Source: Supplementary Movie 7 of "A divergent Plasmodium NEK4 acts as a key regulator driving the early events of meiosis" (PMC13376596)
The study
The authors study early zygote development in the rodent malaria parasite Plasmodium berghei, when meiosis begins after fertilisation and the round zygote starts to become a motile ookinete. They use live imaging, expansion and electron microscopy, a knockout of the kinase NEK4, and omics.

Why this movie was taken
In other eukaryotes the motor protein cytoplasmic dynein acts on microtubules around the nucleus during meiosis, so the authors looked at a zygote-ookinete specific dynein heavy chain, DHC3. The parasites express DHC3 tagged with GFP (PbDHC3-GFP, green); NEK4 is not deleted in this line. Hoechst (blue) labels DNA. Single panel, one live zygote, filmed from 5 hours post-activation (hpa; activation of the gametocytes). The printed clock is minutes:seconds from the start of filming and runs from 00:00 to 03:10; 20 frames, so about 10 s apart if evenly spaced. Playback is 50 times real speed. Scale bar 5 µm. The smaller blue object outside the zygote is not identified in the paper.

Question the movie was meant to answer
Where is DHC3-GFP in the zygote at this stage, and what, if anything, happens to the GFP and DNA signals over about three minutes?

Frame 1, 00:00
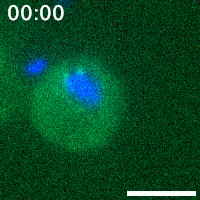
The cell is a *Plasmodium berghei* zygote, a fertilised female gamete about 7 µm across. After the gamete nuclei fuse, the zygote replicates its DNA and enters meiosis, which in *Plasmodium* is known to proceed inside a persisting nuclear envelope, while the cell begins building the apical pole of the future ookinete. Dynein heavy chain is the ATP-burning motor subunit that walks toward microtubule minus ends. In fission yeast and animals, dynein pulls on the nucleus or on envelope-tethered chromosome ends, moving chromosomes so that homologues can pair. The movie asks whether DHC3 sits where it could do similar work, and whether the nucleus moves.

At 5 hpa this zygote is still round, with no visible protrusion. Its DNA forms one compact oval, roughly 3 by 2 µm, lying off-centre toward one side of the cell. Most DHC3-GFP is spread through the cytoplasm, probably a pool not bound to any one structure, but a weak enrichment caps one end of the nucleus, with perhaps two small foci at the DNA edge nearest the cell surface. These could mark dynein on perinuclear microtubules or at a microtubule-organising centre; neither is labelled, and Hoechst overlap makes the cap less certain. One frame cannot show motion. The small DNA-containing body outside is unidentified, possibly a male gamete or a residual nucleus.

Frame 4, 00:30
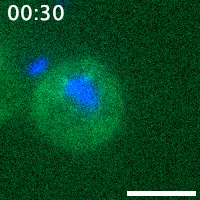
The nucleus changes shape mildly at the end where DHC3 is enriched, and the two DHC3 sites move apart along its edge. Over 30 s the DNA keeps its overall proportions, but the capped end flattens between two corners and one flank becomes very slightly concave. The two tentative DHC3-GFP foci recur in successive frames, which makes noise unlikely. They sit at these corners and separate from about 1.2 µm to 1.5 µm by 00:20 and 1.75 µm at 00:30, first because the flank-side focus slides about 0.5 µm along the nucleus, then because the focus nearest the cell surface shifts the other way as it dims.

DHC3 motors at the envelope, pulling along cytoplasmic microtubules, could spread the sites and flatten the nucleus this way. Equally, the foci might ride on two separating microtubule-organising centres: in *P. berghei* the meiotic organising centre is reported to duplicate by 2–4 h after fertilisation and to nucleate a microtubule array inside the nucleus (PMC13439184). Neither microtubules nor envelope is labelled, and a tilting nucleus could also change its profile.

The DNA shifts inward, away from the nearest surface, by roughly 0.35 µm while the cell stays round, too little to call directed movement. The surface-side focus looks fainter at 00:30, perhaps from focus.

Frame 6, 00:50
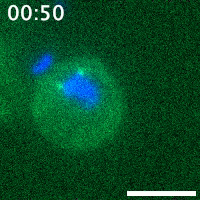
The nucleus swings inside the zygote, and DHC3 is at its most concentrated as it does so. Between 00:40 and 00:50 the DNA's long axis turns by roughly 15–20° and the line joining the two DHC3 foci turns the same way by about 20°. The focus nearest the cell surface moves about 0.6 µm and ends about 0.35 µm closer to that surface. The other slides sideways by about 0.5 µm, so the pair spreads from roughly 1.6 to 1.9 µm, and the DNA centre moves 0.3 µm, reversing its earlier inward shift. The cell outline holds still, so this is movement of the nucleus within the cell.

Both foci brighten together, to nearly twice the cytoplasm. Motors loading at two envelope sites and pulling could turn the nucleus in this way, but foci and DNA move within the same 10 s interval, so which leads cannot be told. Rotation of a structure inside the nucleus, or refocusing as it tilts, could also contribute.

The DNA was nearly a smooth oval at 00:40, then broadened with a shallow notch in one flank, so its outline can change within 10 s.

Both foci now stand 0.2–0.3 µm beyond the Hoechst edge, probably at the envelope or on adjacent microtubules. This eases the earlier overlap worry, and their rebrightening argues against bleaching. Whether DHC3 pulls or is carried remains unproven.

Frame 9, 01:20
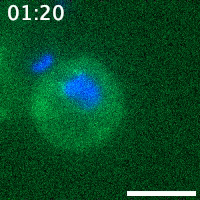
The nucleus has paused in its new orientation, and its DHC3 foci are losing definition. The DNA stays within about 0.2 µm of where it was at 00:50 and turns little further, so the swing was a brief step. At 01:00 both foci are already weaker, about 2 µm apart, with the flank-side one smeared and standing clear of the DNA. By 01:20 both are weak caps about 1.5 µm apart.

Motors may be detaching into the cytoplasmic pool, or the foci may have moved slightly out of the focal plane. The DNA outline remains equally sharp, so a large focus change is unlikely. At 01:20 a broad DHC3-rich patch also appears in the cytoplasm near the cell surface on the flank side, well away from the nucleus. This shows that the pool is itself uneven, but whether its DHC3 comes from the foci cannot be told.

The DNA keeps two corners facing the caps and a notch about 0.2 µm deep in one flank, with the surface-side corner drawn to a small point at 01:10. This fits local tethering, but bright DHC3 is evidently not needed to hold the shape, which could also reflect slow relaxation.

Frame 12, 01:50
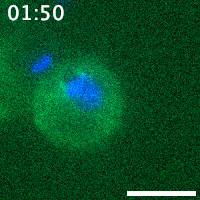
The DHC3 sites outlast the dimming and still sit at the corners of the nucleus, so probably they are persistent attachment points whose signal varies. Both foci re-form by 01:30, about 1.5 µm apart. The one nearest the cell surface then sharpens at 01:40 on its DNA corner and softens by 01:50, although the corner beneath it hardly changes shape. The other is weak at 01:40, but at 01:50 it stands about 0.3 µm clear of the DNA edge.

The unequal changes argue against a simple focus shift. Motors could be loading and unloading at each site. Since the DNA corner keeps its form while the focus brightens and fades, the amount of DHC3 seen there does not set the shape from moment to moment; the motor could equally be riding on a protrusion made by another force, such as microtubules inside the nucleus pushing outward.

The nucleus shifts by no more than about 0.2 µm and keeps its notched flank, so any pulling does not carry it across the zygote. The end of the DNA away from the foci now fades into a dim fringe, so some turning out of the focal plane is likely.

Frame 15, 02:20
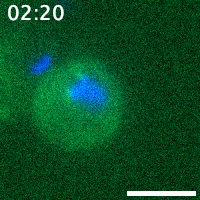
The nucleus turns again, pivoting near the DHC3 focus closest to the cell surface. From 01:50 to 02:20 the DNA's long axis rotates by about 10° in the same sense as the swing at 00:50, and the line joining the foci turns with it by about 25°. The surface-side focus ends within 0.2 µm of its starting place. The flank-side focus comes inward by roughly 0.7 µm, back to the DNA edge, and the DNA centre moves about 0.3 µm away from that side, mostly after 02:10. The foci close from about 1.7 to 1.5 µm.

The sites also vary out of step. At 02:00 the flank-side focus is bright at its corner while the surface-side one is diffuse over a blunter DNA corner. At 02:10 the surface-side focus is distinct again, about 0.3 µm beyond the DNA, while the other breaks into weak patches that merge by 02:20. Uneven loading of motors at two sites could turn a nucleus held at one of them. The flank side could instead be recoiling as microtubules let go, and tilting could alter both brightness and outline.

The DNA corner stays drawn out at 02:20 and its focus is about as bright as at 02:10. The still-round zygote shows small steps of its nucleus, not migration across the cell.

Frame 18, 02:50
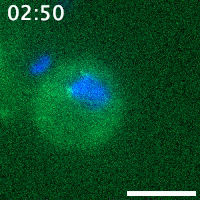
The nucleus holds its new orientation while DHC3 varies at its two corners. At 02:30 the flank-side focus is a broad bright patch against the DNA and the surface-side focus is soft. The surface-side focus is brightest at 02:40, then shrinks to a faint spot by 02:50, while the other becomes compact and bright at a nuclear corner that has drawn to a point. The flank side has therefore kept or regained DHC3 after falling inward, so that retreat did not end its attachment. This exchange suggests that DHC3 loads and unloads at each site separately, though a few frames are not enough to show true alternation, and tilting could bring each focus into the focal plane in turn.

The foci stay about 1.5–1.6 µm apart and the DNA moves by no more than about 0.2 µm over this interval. Pulling at two sites could balance this way.

The notched flank is nearly straight by 02:30 and remains shallow, so the notch is not a permanent feature. The surface-side focus is bright at 02:40 without an obviously sharper DNA corner, again showing that brightness and shape do not follow each other closely.

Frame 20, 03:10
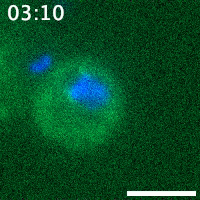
The nucleus ends with its surface-facing corner drawn to a point, although little DHC3 remains there. At 03:00 DHC3 is bright on this corner and slightly softer at the other. By 03:10 both are weak: a diffuse patch lies about 0.4 µm beyond the DNA point and a faint cap borders the other corner. A pointed shape without a bright focus again shows that shape and DHC3 brightness are only loosely coupled. The cytoplasmic pool has not dimmed to match, which argues against bleaching alone; motor release or a small focal shift could explain the fading.

Over about three minutes DHC3 repeatedly returns to two sites on one side of the nucleus. The nucleus turns by about 20° in one sense, mainly around 00:50 and again by 02:20, and since 01:00 its DNA has drifted about 0.6 µm away from the flank-side site, in a still-round zygote. That fits dynein tugging on the envelope along microtubules, perhaps moving meiotic chromosomes inside. A spindle turning inside the nucleus with DHC3 near its poles is an alternative. Whether DHC3 generates the force, or chromosomes pair, cannot be judged here.

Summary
*Plasmodium* is known to carry out meiosis inside an intact nuclear envelope, so motors in the cytoplasm must act on chromosomes through that envelope. In this zygote most DHC3-GFP is diffuse in the cytoplasm, and a small fraction gathers at two sites on one side of the DNA. At 00:00 it forms a weak cap on an oval DNA mass, with two maxima about 1.2 µm apart. Between 00:40 and 00:50 the nucleus swings by about 15–20°, and DHC3 forms its two brightest foci, about 1.9 µm apart and just beyond the DNA edge. The foci fade by 01:20, recur by 01:30 and then vary unequally. The nucleus turns again between 01:50 and 02:20, pivoting near the focus closest to the cell surface. At 03:10 the surface-facing DNA corner is pointed although its focus is faint. Overall the nucleus turns about 20° and its DNA ends about 0.5 µm from its start, while the zygote stays round. Dynein may tug at attachment points on the envelope, but force, envelope and microtubules are not shown.

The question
The movie answers this partly. It is clear on location: DHC3-GFP is mainly cytoplasmic, with two recurring enrichments beside the DNA on one side, best seen at 00:50 and also at 01:40, 02:00, 02:40 and 02:50. It is also clear that the signals change: the foci shift, separate by roughly 1.2–2.0 µm, fade and return, while the DNA turns and alternates between smoother and cornered or notched outlines (00:00, 00:50, 01:10, 03:10). The DNA drifts by about 0.6 µm after 01:00 but does not cross the cell. Its small steps, typically 0.1 µm per 10 s, resemble those of the 3 hpa DHC3 zygotes and of two *nek4*-knockout nuclei at 4 hpa, and are smaller than those of two NEK4-GFP nuclei at 4 hpa. These are few cells, so the comparison is only a guide. Cause is not answered. Focus brightness shows no detectable relation to how pointed the DNA is, and turning out of a single focal plane remains possible.

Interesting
Two DHC3 sites share one side of the nucleus, and the line between them turns with it. They could mark duplicated microtubule-organising centres, which are reported by 2–4 h after fertilisation together with a microtubule array inside the nucleus (PMC13439184), or two clusters of envelope attachments. I am confident there are two recurring sites, but unsure what they are. Expansion microscopy with tubulin, centrin, nuclear pore and telomere markers would test this.

The sites brighten and fade separately, and a DNA point can outlast its bright focus. Motors may turn over while microtubules or a slowly relaxing envelope hold the shape. Pushing from inside is also possible: electron microscopy of developing ookinetes found straight nuclear tails, one with a microtubule within (PMC12822446). Confidence is low to moderate, because focus could contribute. Fast volumetric imaging with an envelope marker, photobleaching of single foci, microtubule depolymerisation and DHC3 depletion would separate these explanations.

The cytoplasmic DHC3 pool is not uniform. A broad enriched patch appears at 01:20 near the cell surface on the flank side and weakens after 02:00. It could be local accumulation, or cytoplasm displaced by an organelle. Confidence is low. ER and organelle markers, with free cytosolic GFP as a control, would decide.

